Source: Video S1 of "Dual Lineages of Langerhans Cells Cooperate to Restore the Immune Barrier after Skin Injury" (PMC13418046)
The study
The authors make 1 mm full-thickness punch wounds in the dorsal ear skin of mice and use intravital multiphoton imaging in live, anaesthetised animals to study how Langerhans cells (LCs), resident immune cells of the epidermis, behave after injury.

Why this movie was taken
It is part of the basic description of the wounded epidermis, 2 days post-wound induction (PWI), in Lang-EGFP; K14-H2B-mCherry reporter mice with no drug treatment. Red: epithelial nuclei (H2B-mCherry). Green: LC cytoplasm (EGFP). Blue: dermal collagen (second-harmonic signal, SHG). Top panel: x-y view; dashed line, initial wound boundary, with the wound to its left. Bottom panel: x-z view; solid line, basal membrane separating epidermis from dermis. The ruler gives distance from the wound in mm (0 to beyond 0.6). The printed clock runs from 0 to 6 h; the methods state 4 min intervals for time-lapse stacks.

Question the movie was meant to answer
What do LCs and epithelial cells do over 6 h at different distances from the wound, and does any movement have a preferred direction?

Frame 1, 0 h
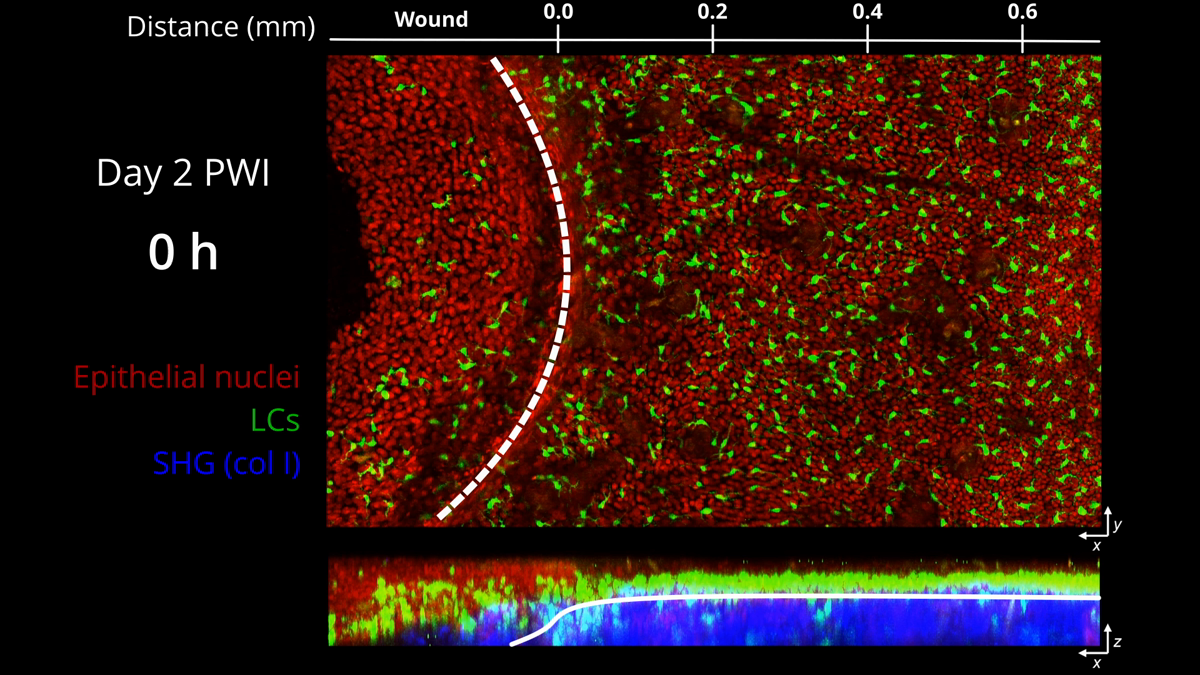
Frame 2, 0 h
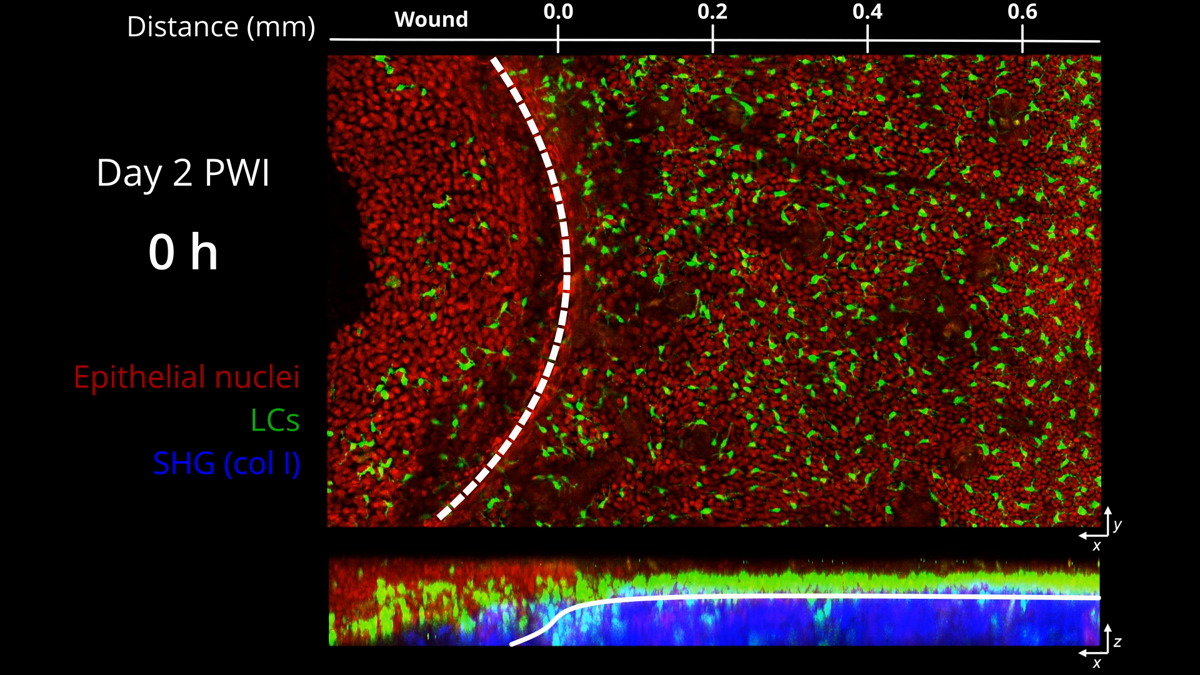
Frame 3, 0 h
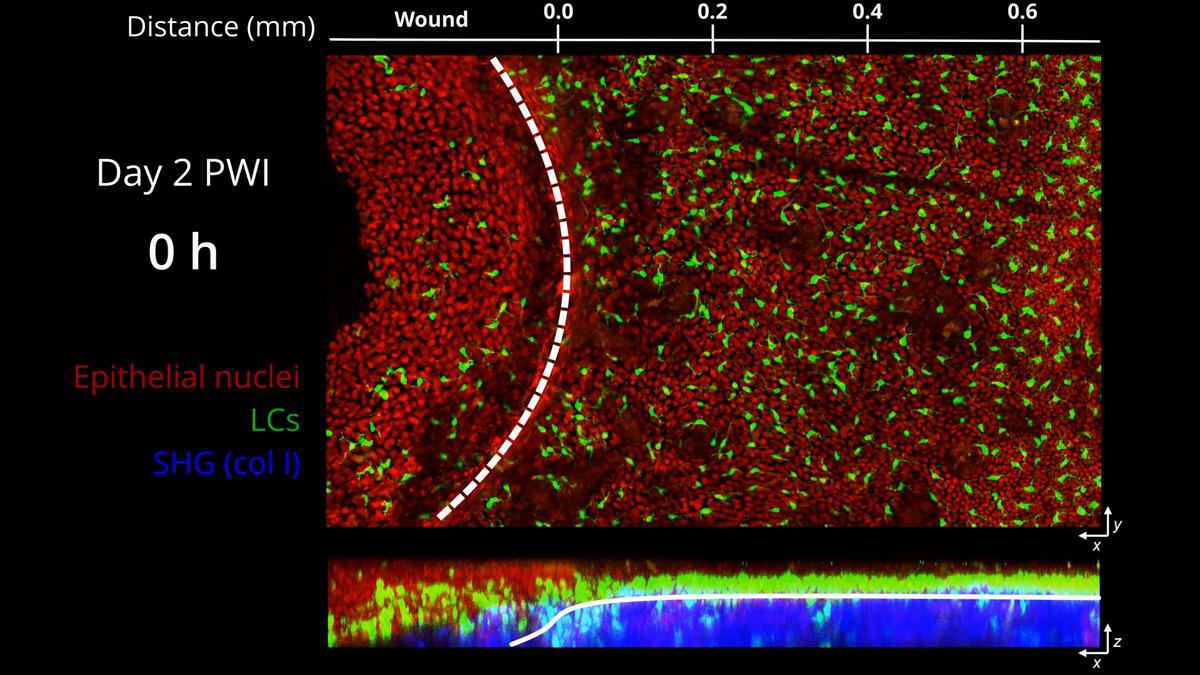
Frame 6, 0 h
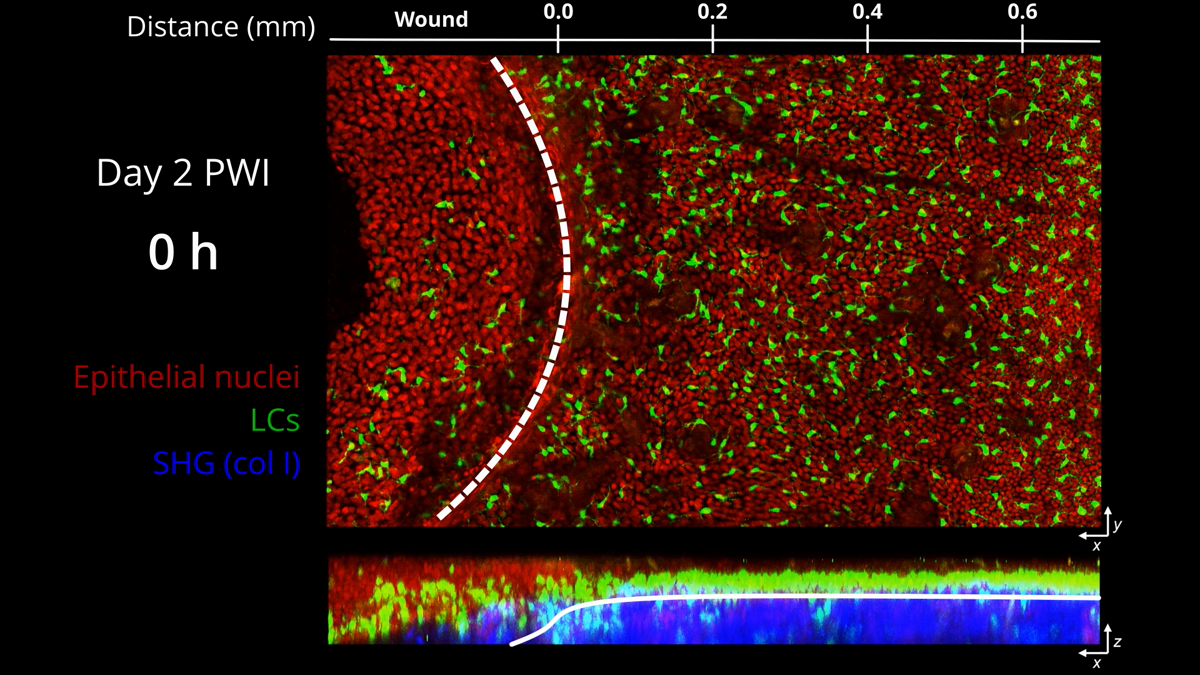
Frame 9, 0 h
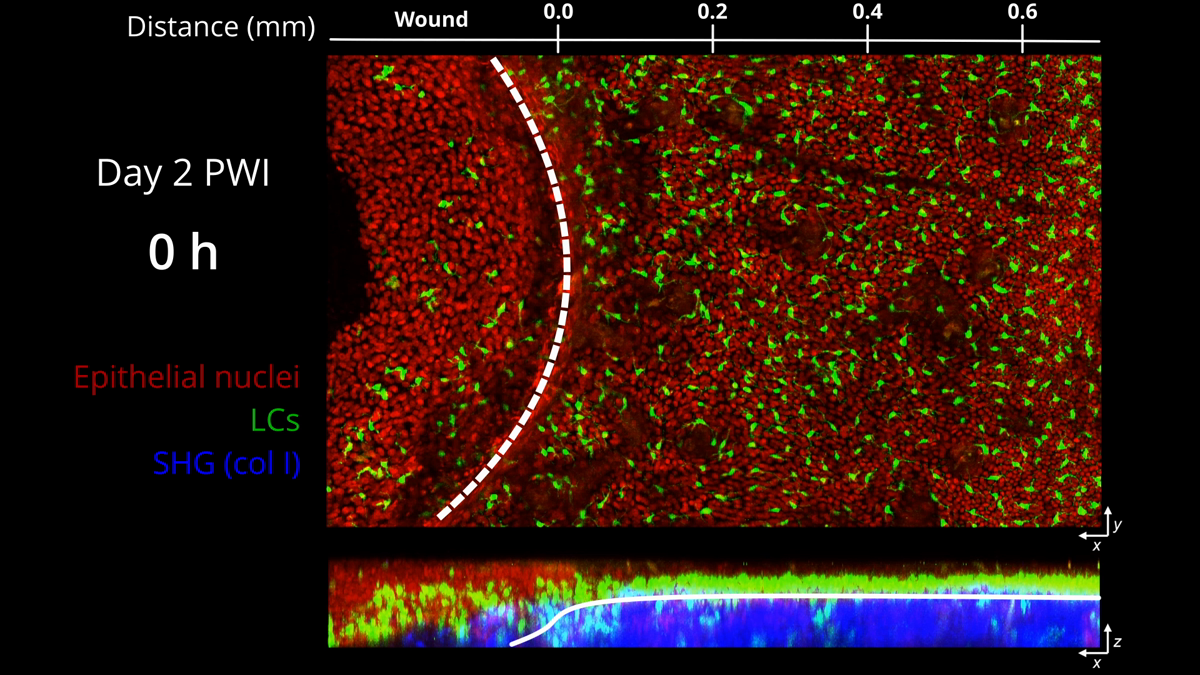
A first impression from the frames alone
LCs and keratinocytes share one slow inward flow. Tracked H2B-mCherry nuclei in the new epithelium advance a median of about 18 µm in 6 h, 99% of them inward. LCs there advance a similar distance, 86% inward. The distant epidermis is an internal reference and hardly moves, so whole-ear drift does not explain this. Resident LCs therefore probably enter the new epithelium as part of the advancing sheet, with no visible wave of distant LCs. Shared direction alone does not show that keratinocytes carry LCs, because both could follow the same cue.

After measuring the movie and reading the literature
Skin immune cells partly ride the healing sheet
Two days after a skin punch, keratinocytes and Langerhans cells both move slowly toward the wound, as the paper reports, and in these movies the Langerhans cells' average drift rises and falls with the local keratinocyte sheet while each cell also wanders on its own.

The observation is real and the paper already reports it. Two days after a punch wound, nuclei of the new epithelium move inward by about 15-19 µm in 6 h, by template flow and by tracking (790 nuclei, 95% inward). Langerhans cells (LCs) there move a median 16 µm; 48 of 56 go inward. Both drifts reach zero by about 0.5 mm, where field drift is about 1 µm or less. No wave of distant LCs is visible.

What cannot be tested comes first. No panel stops the sheet completely, there is one mouse per condition, only this movie shows LCs in new epithelium, and depth is flattened.

LCs are not locked to their neighbours. About the local flow they scatter 13-15 µm, nuclei about 5. At 0-200 µm outside the wound they lag the sheet in 5 of 5 panels, by 1.5 to 6.8 µm, although not at 100-200 µm in the main movie (31 of 62 slower).

Yet their mean motion carries the sheet's signature. With distance adjusted for, the sideways motion of LCs follows that of local nuclei in 8 of 11 strata, and radial motion in 5 of 11; in the new epithelium the radial slope is 1.02 [0.27, 1.83]. The other strata are uncertain, and radially at 0-100 µm in the main movie the slope is 0.15 [-0.19, 0.47], against carriage. Follicles stay nearly fixed while nuclei stream past in the DMSO panel, so deforming tissue does not explain this.

The perturbation movies point the same way. At 0-200 µm, Epi-Rac1 loss lowers LC inward drift by 1.9 [0.8, 2.9] and local nuclear drift by 1.7 [1.4, 1.9]; the CXCR2 inhibitor lowers them by 9.6 [8.3, 11.0] and 9.2 [8.3, 9.9]. LC drift relative to the sheet changes in neither pair. Near the inhibited wound LCs even drift outward (80 of 193 inward), which needs movement of their own.

The paper measured LC total displacement in Epi-Rac1 KO and concluded that the sheet is dispensable for LC motility; my net displacements agree (7.9 and 8.7 µm). Direction relative to the sheet is a different quantity, which I did not see reported. The paper's 3-mouse data state unchanged epithelial displacement under the inhibitor, and LC-Rac1 loss blocks entry: both argue against carriage as the whole cause. Zebrafish LC arrival is separable from closure too.

Verdict: observation confirmed; carriage partly supported, as one contribution (inferred, about 55%). The decisive step is LC-minus-neighbour drift, in 3D, in all the authors' mice.

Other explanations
1) Independent active LC migration along a CXCR2-type cue, in parallel with the sheet (the paper's view): about 30%. For: LC-specific Rac1 loss blocks entry, LC total displacement is kept in Epi-Rac1 KO, CXCR2 inhibition removes direction in 3 mice with epithelial displacement reported unchanged. Against, in these movies: the slope and subtraction results of a check, and the danirixin panel's sheet moves less than half as far inward as its DMSO panel (7.1 and 16.3 µm).
2) Purely passive carriage: about 5%. Against: LC scatter, lag, outward drift near the danirixin wound, LC-Rac1 KO.
3) Drift, tissue deformation, repeated frames: about 3%. Far field about 1 µm or less; follicles nearly static, about 1-3 µm outward in danirixin.
4) Depth mismatch or tracking bias: likely adds to the LC lag and scatter; cannot easily make slopes near 1 or equal drops. Not excluded.
5) Mouse-to-mouse wound stage, with both populations answering one cue: about 7%; could give the paired drops, less easily the tangential slopes.

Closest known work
Nearest: PMC13418046 itself (opened): same movie and the same shared inward movement; it concludes that epithelial migration is dispensable for LC motility. Left as new: LC drift measured against neighbouring nuclei.
PMC12516128 (opened, passages): zebrafish LCs migrate to epidermal scratches; with nocodazole LC migration falls while wounds close at equal rates, evidence that LC arrival is separable from closure, and against pure carriage.
PMC7723264 (opened, passages): mouse scratch wounds, keratinocytes faster near the wound; cites Park et al 2017 for ear full-thickness wounds; no LC passage surfaced.
PMC12154774 (opened, passages): same group, LCs gather at 1 mm ear wounds within 24 h, C3-dependent; no sheet comparison in the passages read.
Park et al 2017 was not found by search and was not opened.

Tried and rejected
My first report read the danirixin panel as decoupling and the r=0.05 of a check as independence. Subtracting local sheet motion and adjusting for distance did not bear that out; withdrawn. I also called the Epi-Rac1 contrast a specific loss of LC direction; LC-minus-nuclei shows no difference (0-100 µm: 1.3 [-0.6, 3.2]), so that is withdrawn. LCs 24.6 µm faster than nuclei at -75 to 0 µm: rejected, nuclei there are locked to static features. Checks failed or timed out; rerun in checks. Automatic follicle finding mostly picked far bright cells and its printout was cut; hand-picked follicles used instead (one small-window match, r=0.46, discarded). Not registered to collagen: shown only in x-z.

